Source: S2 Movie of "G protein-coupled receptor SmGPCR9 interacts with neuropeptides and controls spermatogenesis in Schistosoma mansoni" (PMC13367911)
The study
The authors study SmGPCR9, a receptor of the parasitic flatworm S. mansoni, and two neuropeptides tested as its possible ligands, SmNPP26 and SmNPP41. They use RNA interference to knock down each gene in adult worm couples kept in culture for 15 days, and examine the worms' bodies, movement, pairing, eggs and gonads.

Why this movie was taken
It is one of five clips comparing couples given dsRNA against each target gene with two controls (untreated, or irrelevant ampR dsRNA). This clip is the Smnpp26 dsRNA group (15 µg/mL), after 6 days of treatment. Adult couples were cultured in M199 medium and monitored by bright-field microscopy; there is no fluorescent marker. Single greyscale panel; a mouse cursor is visible in the first frame, and the field may shift during the clip. Frame interval and scale are not given; no clock or scale bar is visible in the first and last frames.

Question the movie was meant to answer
What are the body shape and movement of an adult couple after 6 days of Smnpp26 dsRNA treatment?

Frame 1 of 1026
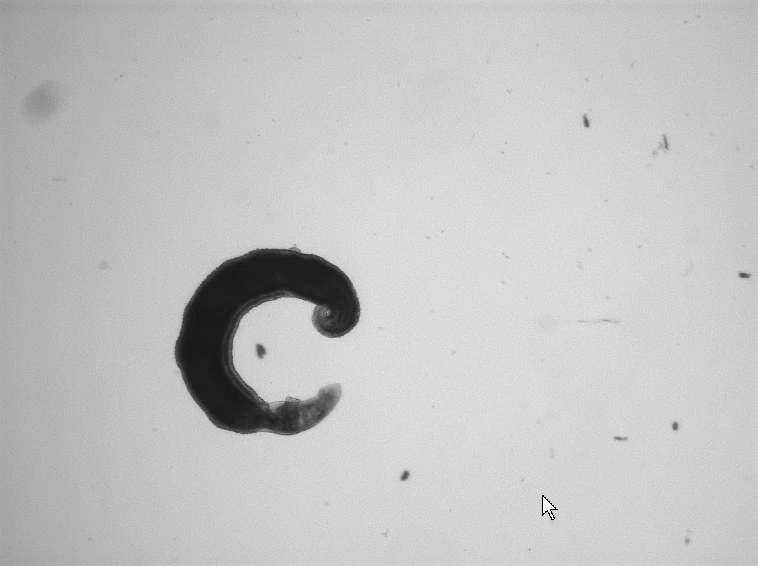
The subject is an adult *Schistosoma mansoni* couple. In this species the stout male folds his flanks ventrally into a gynaecophoric canal that holds the slender female, and pairing sustains her sexual maturation and egg production. Circular, longitudinal and dorsoventral muscles under the tegument bend and shorten the body; suckers provide anchorage, and nerves releasing classical transmitters and neuropeptides set muscle tone. Smnpp26 dsRNA should deplete the transcript for one candidate SmGPCR9 ligand, so the clip asks whether the worms can still hold a normal shape and move after six days.

The male is bent ventrally into a thick C, with his tail rolled into a tight spiral, suggesting strong ventral muscle tone. His tapered, paler forebody is free at the other end, with a small projection on its inner side that is probably the ventral sucker. The canal margins run along the concave side. The female cannot be separated from him in this dense transmitted-light silhouette, so she is probably enclosed, but pairing is unconfirmed. Small dark bodies nearby may be eggs or debris.

One frame cannot distinguish sustained contraction from a passing bend, and curling alone cannot be attributed to the knockdown without the control clips.

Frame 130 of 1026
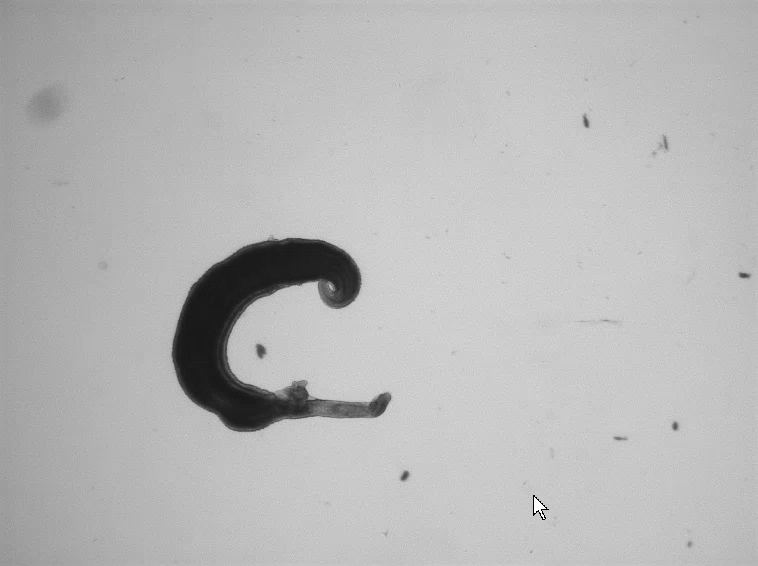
The male swings his forebody back and forth, probably searching, while his trunk holds a nearly fixed ventral bend. The forebody first swings in toward the tail, then back outward as a short, thick stub. It later stretches into a thin rod that sweeps inward until the head almost meets the tail roll, and finally points outward, with the oral-sucker end hooked ventrally. Flatworms have no rigid skeleton; in schistosome larvae, circular muscle constricts and lengthens the body and longitudinal muscle shortens it [PMC3894222]. The same pair probably drives the thinning and shortening here, with one-sided longitudinal contraction making the swings. Neural control of forebody muscle therefore probably still works on day 6.

The inner projection now stands out as a cupped, stalked organ, which supports its identity as the ventral sucker. It appears to grip nothing, so the probing produces no clear travel.

The trunk opens only slightly and the tail stays rolled, so the curl looks like sustained tone, although a normal resting posture remains possible. No female emerges, and pairing is still unconfirmed.

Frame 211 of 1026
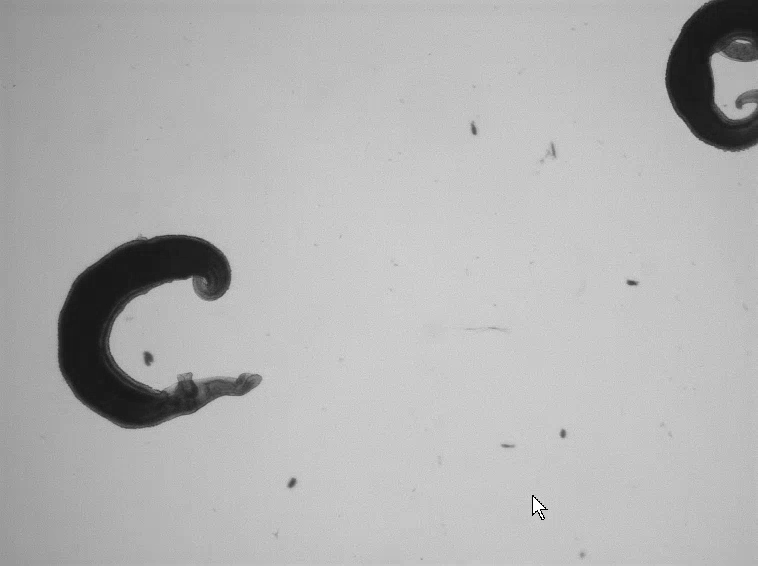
The male runs through another search cycle with his forebody while the trunk keeps its ventral bend. The thin rod first swings in toward the tail, then shortens and thickens into a stub, as longitudinal muscle contraction would produce. It next folds sharply inward and finally swings back out, partly re-extended. As the rod shortens, the bulge on his dorsal side behind the ventral sucker smooths out, perhaps because tissue squeezed back during extension returns forward. The ventral sucker flattens and then protrudes again with an open rim, so its muscles also seem active, but it still grips nothing.

The male does not crawl: the final displacement is a field shift, since the surrounding particles move with him. That shift brings in a second worm or couple, also strongly curled, with a pale, hooked tip inside its bend. Curling is therefore not peculiar to one animal, though two examples without controls cannot tie it to Smnpp26 loss. No separate female is visible in the first animal.

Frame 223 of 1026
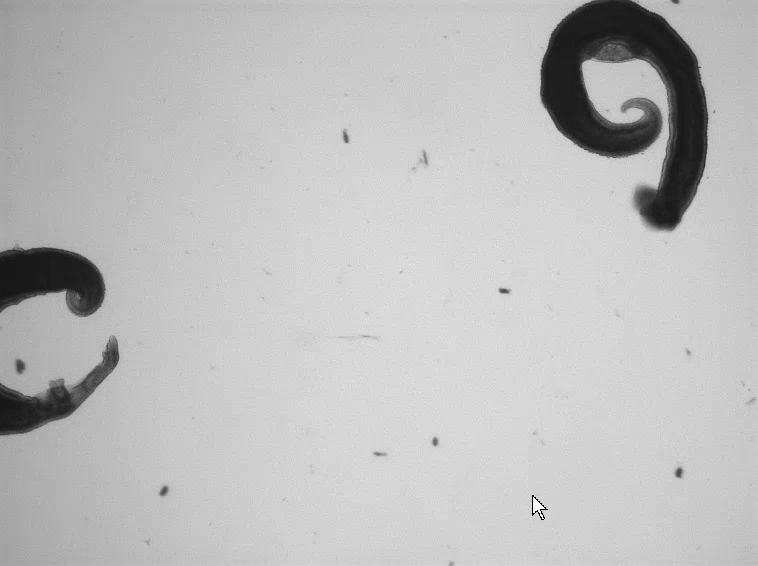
The first male begins another search stroke, and its phases are now clear: the head end bends first and the rest of the forebody follows. The oral-sucker tip quickly hooks ventrally, then the shaft behind it tilts toward the tail, and finally the tip unbends partly as the rod lengthens and thins. This sequence suggests one-sided longitudinal contraction near the head, followed by circular-muscle squeezing along the shaft. The ventral sucker stays erect but unattached, and the visible trunk and tail roll barely change.

As the field continues to shift, most of the second animal comes into view. Its body sweeps into a large hook, and the pale tip noted earlier ends a tapering inward spiral, so it is probably the tail. The opposite, blurred end probably lifts out of focus and could be the forebody. A translucent bulge inside the bend may be a canal fold or part of a female; pairing remains unresolved. This animal shows little clear movement here, though the interval is too short to call it immobile.

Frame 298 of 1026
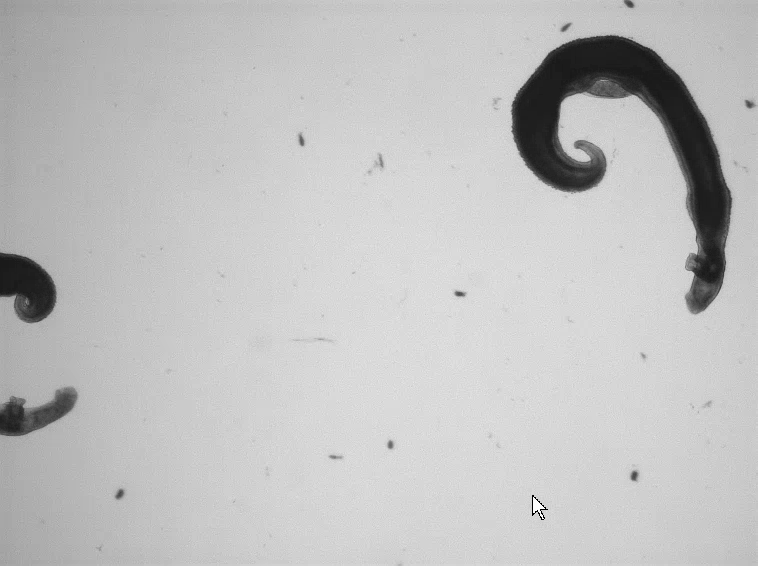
The second animal is clearly mobile and can tighten and release its tail curl, so its curl is at least partly active movement, not a locked posture. Its out-of-focus forebody first swings out and comes into focus, revealing a stalked ventral sucker and tapered head, which confirms this is the front end. The front trunk briefly swings farther outward, carrying the forebody out of view, then returns. The tail next winds into a tight, multi-turn spiral inside the trunk bend, holds, and unwinds to an open hook, probably as ventral longitudinal muscle contracts and relaxes. Meanwhile the trunk behind the sucker becomes swollen and wavy, consistent with a peristaltic contraction. The sucker grips nothing and the worm makes no clear headway.

Its finely bumpy dorsal edge fits the tubercles of a male, and two signs suggest he holds a female. The concave-side bulge proves to be a strap: as the tail unwinds, a nearly clear gap opens between it and the trunk wall, as a loop of her body arching out of the canal would leave. A small pale nub also pokes from the front of the canal just behind the ventral sucker, where a female's head would lie. A detached canal fold is still possible.

The first male also bends both ways. He swings his forebody out, in, then folds it sharply toward his dorsal side into a stub before re-extending, while his tail roll barely changes. The two animals therefore differ in tail activity under the same dsRNA.

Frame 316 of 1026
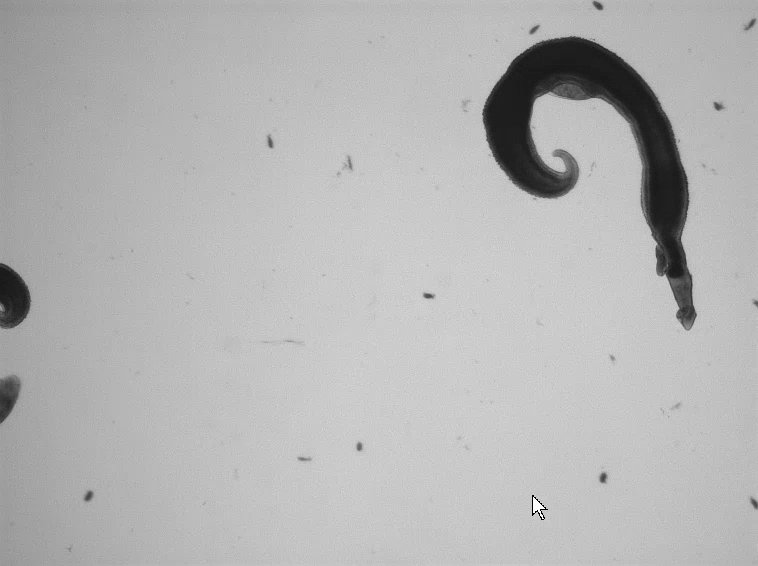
The second animal is extending its forebody in a stroke like the first male's, so both worms keep this behaviour under Smnpp26 dsRNA. Its ventrally hooked head unbends first. The forebody then narrows and lengthens steadily into a straight, tapered shaft, and ends angled slightly outward with the oral-sucker end set off as an arrowhead. Circular muscle probably squeezes the shaft while ventral longitudinal muscle relaxes. The trunk just behind stays swollen, joined to the shaft by a narrowed neck, which suggests that muscle contracts segment by segment.

As the forebody stretches, the ventral sucker folds from an erect cup to lie flat against the body. Its stalk may be retracting, or the stretching wall may be pulling it over; either way it holds no substrate, and the worm makes no clear headway.

The tail tightens slightly, then opens fairly abruptly to a looser hook. The concave-side strap persists, now pressed close to the trunk, while the pale nub behind the sucker cannot be seen, so a female remains probable but unproven. The first male, leaving the field, draws his forebody inward while his visible tail roll persists.

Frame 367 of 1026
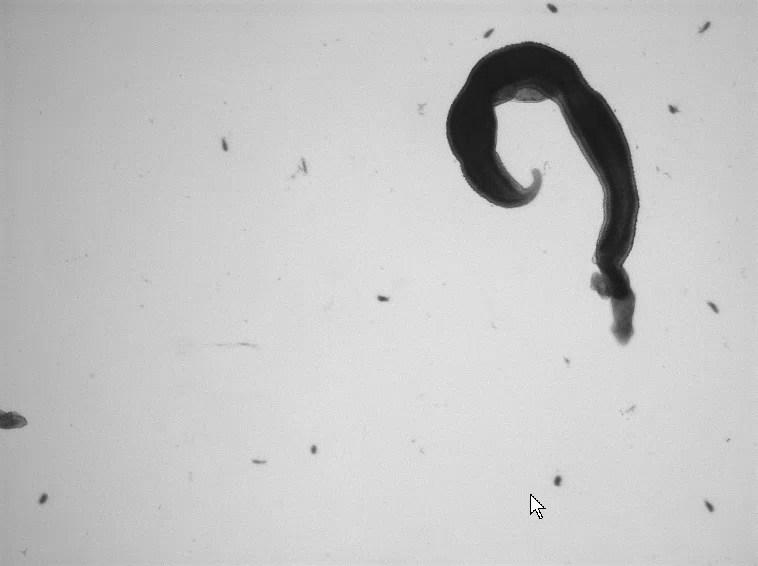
The second animal now folds his forebody sharply toward his dorsal side, so the inward curl is not the only posture his muscles can produce. The straight shaft swings outward, folding at the neck behind the ventral sucker to nearly a right angle. It holds briefly, then returns faster, ending short, thick and tipped out of focus. Dorsal longitudinal muscle probably drives the outward bend, with ventral muscle relaxing.

The ventral sucker lifts off the body on the outer side of this bend, where the wall should be most stretched. This weakens the idea that stretching alone flattened it. It still grips nothing.

The fold also exposes a tiny pale bead at the front lip of his canal, where the nub showed earlier. It is probably the tip of a female's head, drawn back almost fully, though a bit of canal margin could look similar. The concave-side strap persists.

Meanwhile the swelling behind the neck gives way to a longer, slimmer front trunk, and thicker regions appear farther back, as a rearward peristaltic wave would produce. The dark mass in the otherwise pale forebody is probably pigment in the front of the gut. The tail opens further and stays hooked. The first male, mostly out of view, still hooks and extends his head.

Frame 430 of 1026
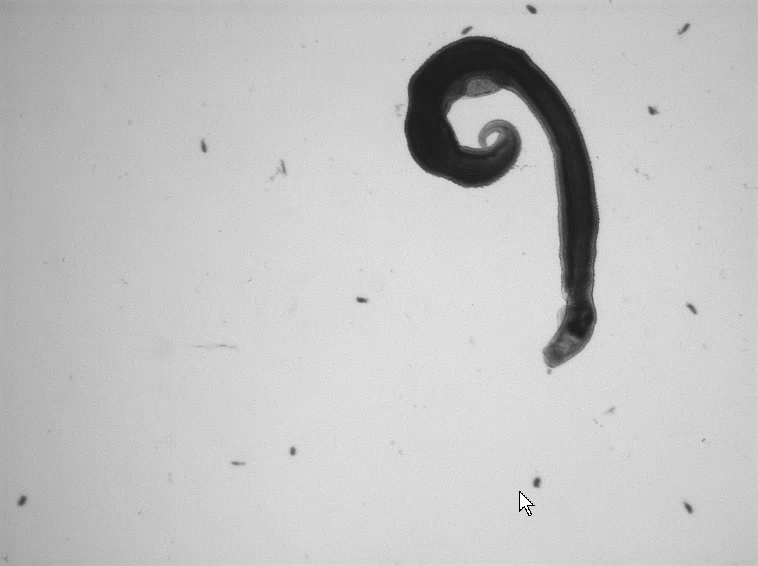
The second animal can close his whole trunk into a ring and open it again, so movement under Smnpp26 dsRNA is not limited to the forebody and tail. He first repeats the dorsal swing: the forebody folds outward to nearly a right angle and the front trunk bends after it. He then reverses. The front trunk draws in toward the tail as the tail winds, bends ventrally across it and tightens until the forebody crosses his own body as a full ring, probably through ventral longitudinal contraction along most of his length. The release is much faster: the trunk springs back to a nearly straight shaft, which could reflect dorsal muscle, elastic recoil or both. The tail winds into several turns, then loosens but remains coiled.

During closure the forebody lengthens with the ventral sucker flat against it. When it shortens, the sucker rises as a stalked cup. This coupling revives stretching as one cause of the flattening, though active retraction remains possible. The sucker still shows no grip, and the worm makes little headway.

The pale bead at the front of the canal shows again during the dorsal swing. The concave-side strap travels with the same part of the trunk and protrudes more when it bends, as a slack loop of an enclosed female would; a bunched canal fold could do the same.

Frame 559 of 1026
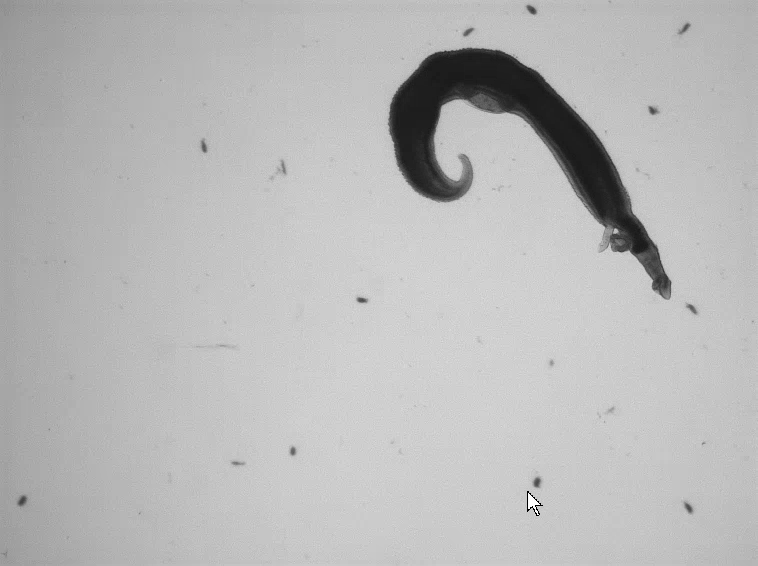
A female probably now pushes her head out, which makes this second animal very likely a couple. Late in the interval a pale, slender process emerges at the front lip of the male's canal, just behind his ventral sucker, exactly where the nub and bead showed earlier, and lengthens steadily into a blunt finger. An everted canal fold is less likely, because the process extends separately from the sucker and grows from the tip outward. The persistent concave-side strap could then be a slack loop of her body, though continuity is not visible.

The male first bends his trunk inward until it meets his tightly coiled tail, then releases more gradually and swings outward. His front trunk shortens and thickens, probably through longitudinal contraction, as his tail loosens with one brief retightening. His forebody extends, shortens to a stub and extends again. The ventral sucker stands erect beside the extended forebody, so stretching alone does not flatten it. Pairing and movement therefore both appear to persist under Smnpp26 dsRNA.

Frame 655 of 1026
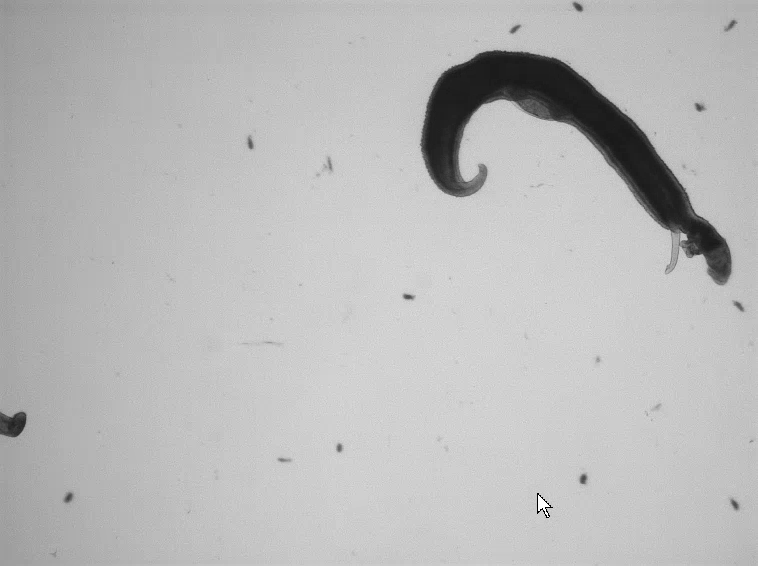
The female probably stretches further out of the male's canal, with her own muscles at work. The pale process swings outward while the male balls up his forebody, is partly hidden behind him, then reappears about one and a half times as long as before. Its tip bends and carries a small step, as a female's oral sucker with her smaller ventral sucker behind it would look, which strengthens the case against a passive canal fold. She then holds about this length, slimming and swinging slightly tailward, while his forebody shortens again, so her length does not simply follow his. Circular muscle probably drove her lengthening, as in the male. Her link to the concave-side strap is still unseen.

The male contracts his forebody into a ball that obscures the ventral sucker, then re-extends it with the sucker upright and unattached. As it re-extends, his trunk and tail draw inward quickly, then open more slowly into a wider arc, so this bend remains adjustable.

Another worm's tip, probably the first male's head, repeatedly enters and leaves at the field edge, including while the field is still. Probing therefore continues in more than one animal.

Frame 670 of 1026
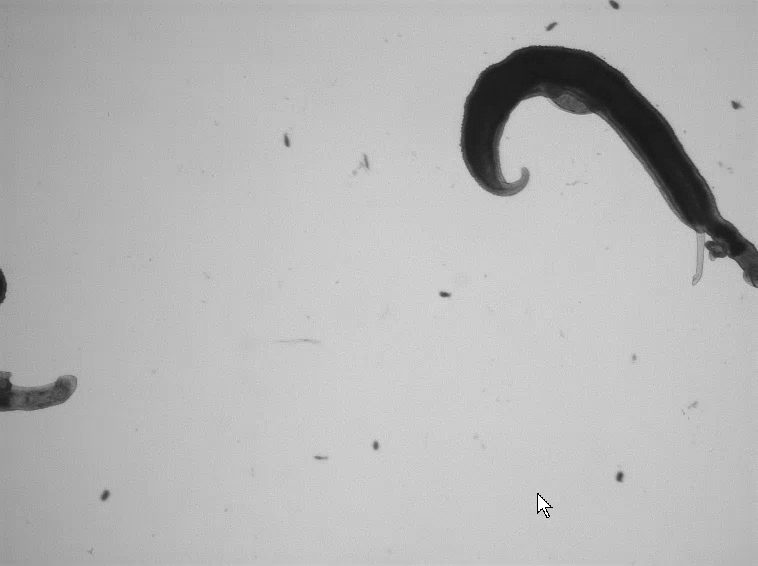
The presumed female keeps stretching from the front of the male's canal. Her pale process straightens and becomes modestly longer, while its tip stays slightly hooked, as continued circular-muscle squeezing with relaxing longitudinal muscle would produce. The male re-extends his forebody over the same period: it narrows and leaves the field, with the ventral sucker still upright behind it and touching nothing visible. This again fits two worms stretching under their own muscle, although her attachment inside the canal is hidden.

Measured against the surrounding particles, the male's front trunk and tail draw slightly closer together, so weak ventral flexion accompanies the stretch. His tail hook loosens briefly, then tightens again. The overall shift toward the edge is field movement, not crawling.

The probable first male makes another search stroke. His forebody lengthens, then swings toward its ventral-sucker side, with the head hooking the same way, and then holds. The dark edge entering beside it may be his rolled tail.

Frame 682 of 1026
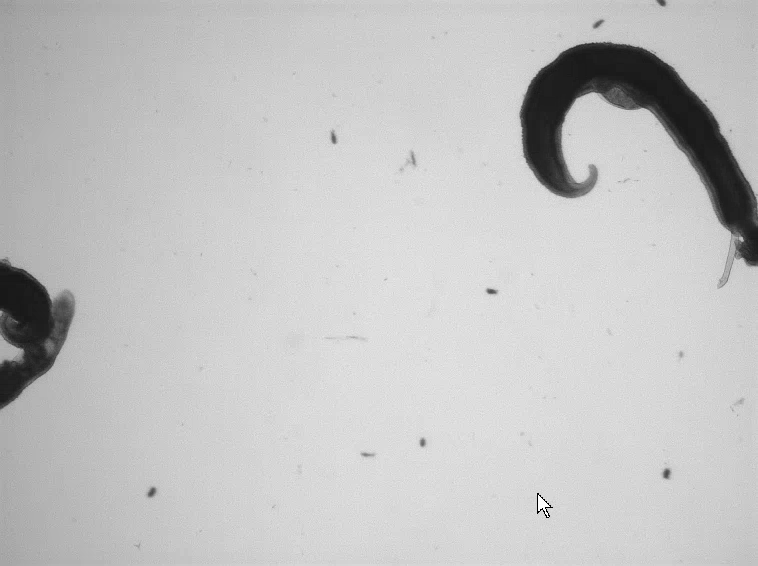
The second male draws both ends of his body toward each other, as ventral longitudinal muscle contraction would produce. Measured against the surrounding particles, his tail and the front of his canal move inward while the middle of his trunk hardly shifts, narrowing the gap between them more clearly than before. His forebody shortens first and fast, with the head hooking ventrally into a stub; the trunk bend follows more gradually. The ventral sucker stays raised beside the stub, then is partly obscured, with no visible grip.

The presumed female's process keeps about the same length, so her stretching has paused. It tilts tailward by roughly the same angle as his front trunk, so he is probably carrying her.

The other animal is now almost certainly the first male, since the dark edge beside him resolves into a tight tail roll. He sweeps his forebody ventrally, unhooking the head on the way, until it meets or overlaps the roll. The roll itself barely moves, again separating an active forebody from a persistently curled tail.

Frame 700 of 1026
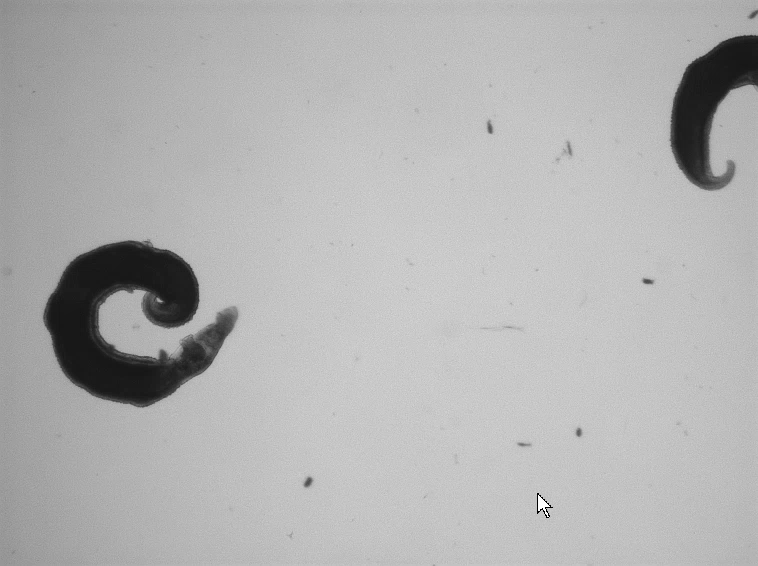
The first male closes his body into a ring and then reopens it, so his forebody can reverse its bend under Smnpp26 dsRNA. The forebody wraps ventrally around the tail roll and stays there briefly. It then swings outward more quickly and ends as a longer, tapered shaft pointing clear of the tail. Ventral longitudinal muscle probably relaxes, perhaps with dorsal contraction, while circular muscle squeezes the shaft longer. The meeting was brief overlap, since the forebody leaves the tail freely.

With his whole body back in view, the posture closely resembles the opening one: a thick C with a tightly rolled tail. This supports sustained ventral tone, although he was out of view for part of the time. The canal margins line the concave side without a separate female. Small projections near the forebody base overlap, so the ventral sucker cannot be singled out confidently.

The second male's tail swings slightly outward against nearby particles, partly reversing his earlier inward draw, but the hook persists. The presumed female leaves view with his front end, so pairing gains no new evidence.

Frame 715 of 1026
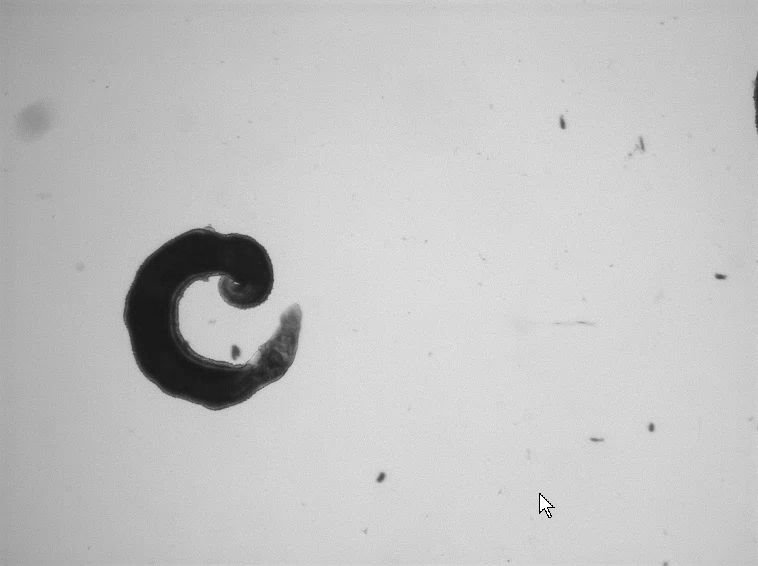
The first male flexes his forebody ventrally again, then eases it partly back while his trunk relaxes its bend. His head swings in toward the tail roll and the forebody shortens and thickens, as one-sided ventral longitudinal contraction would produce. The return is slower and incomplete: the shaft slims again, but its tip ends closer to the tail line than it began. Measured against the surrounding particles, the tail roll and front trunk move apart, so the C opens slightly although the roll itself stays wound. His ventral tone is therefore adjustable in the trunk as well as the forebody.

The opening trunk also clears up the overlap at the forebody base. One dark projection stays with the particles as the canal margin pulls away, so it is a loose body, possibly an egg, and not part of the worm. The paler, rimmed lobe that moves with the forebody is the better candidate for the ventral sucker, and it grips nothing.

No separate female appears in this male, and the second worm has nearly left view.

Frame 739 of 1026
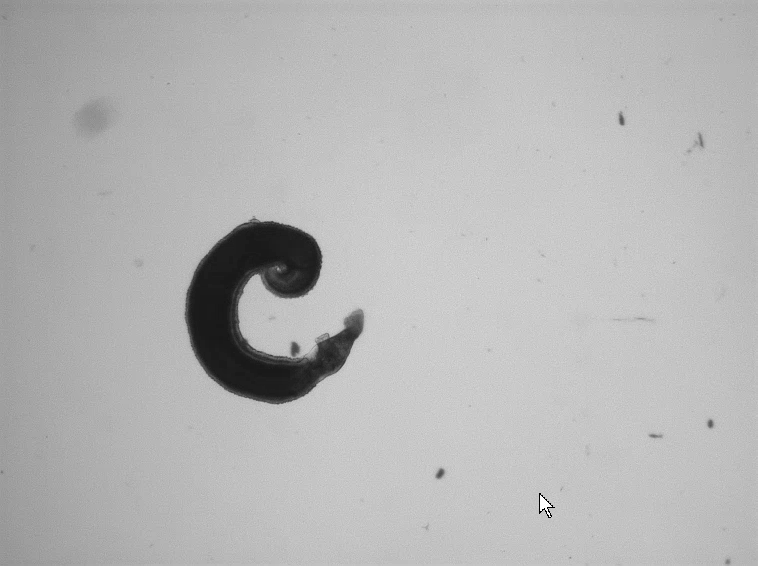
The first male runs a bend-and-release cycle at both ends of his body at once, more than the forebody-only strokes seen earlier. His forebody shortens and draws ventrally while his tail flexes toward it, until his head almost meets the tail roll, probably through ventral longitudinal contraction. The release is faster: the forebody swings outward and slims into a shaft as the tail retreats, then the posture nearly holds. Against the surrounding particles, the C ends more open than it began, although the middle trunk hardly shifts.

The tail roll is also active. A gap at its centre widens and then closes, so the inner turns briefly loosen and rewind, and my earlier picture of a nearly fixed roll was too strong.

As the forebody swings out, the paler lobe stands up as a rimmed, translucent cup, which strengthens its identity as the ventral sucker. It still grips nothing, and his sideways shift is field movement. No female emerges, so pairing in this male remains unconfirmed.

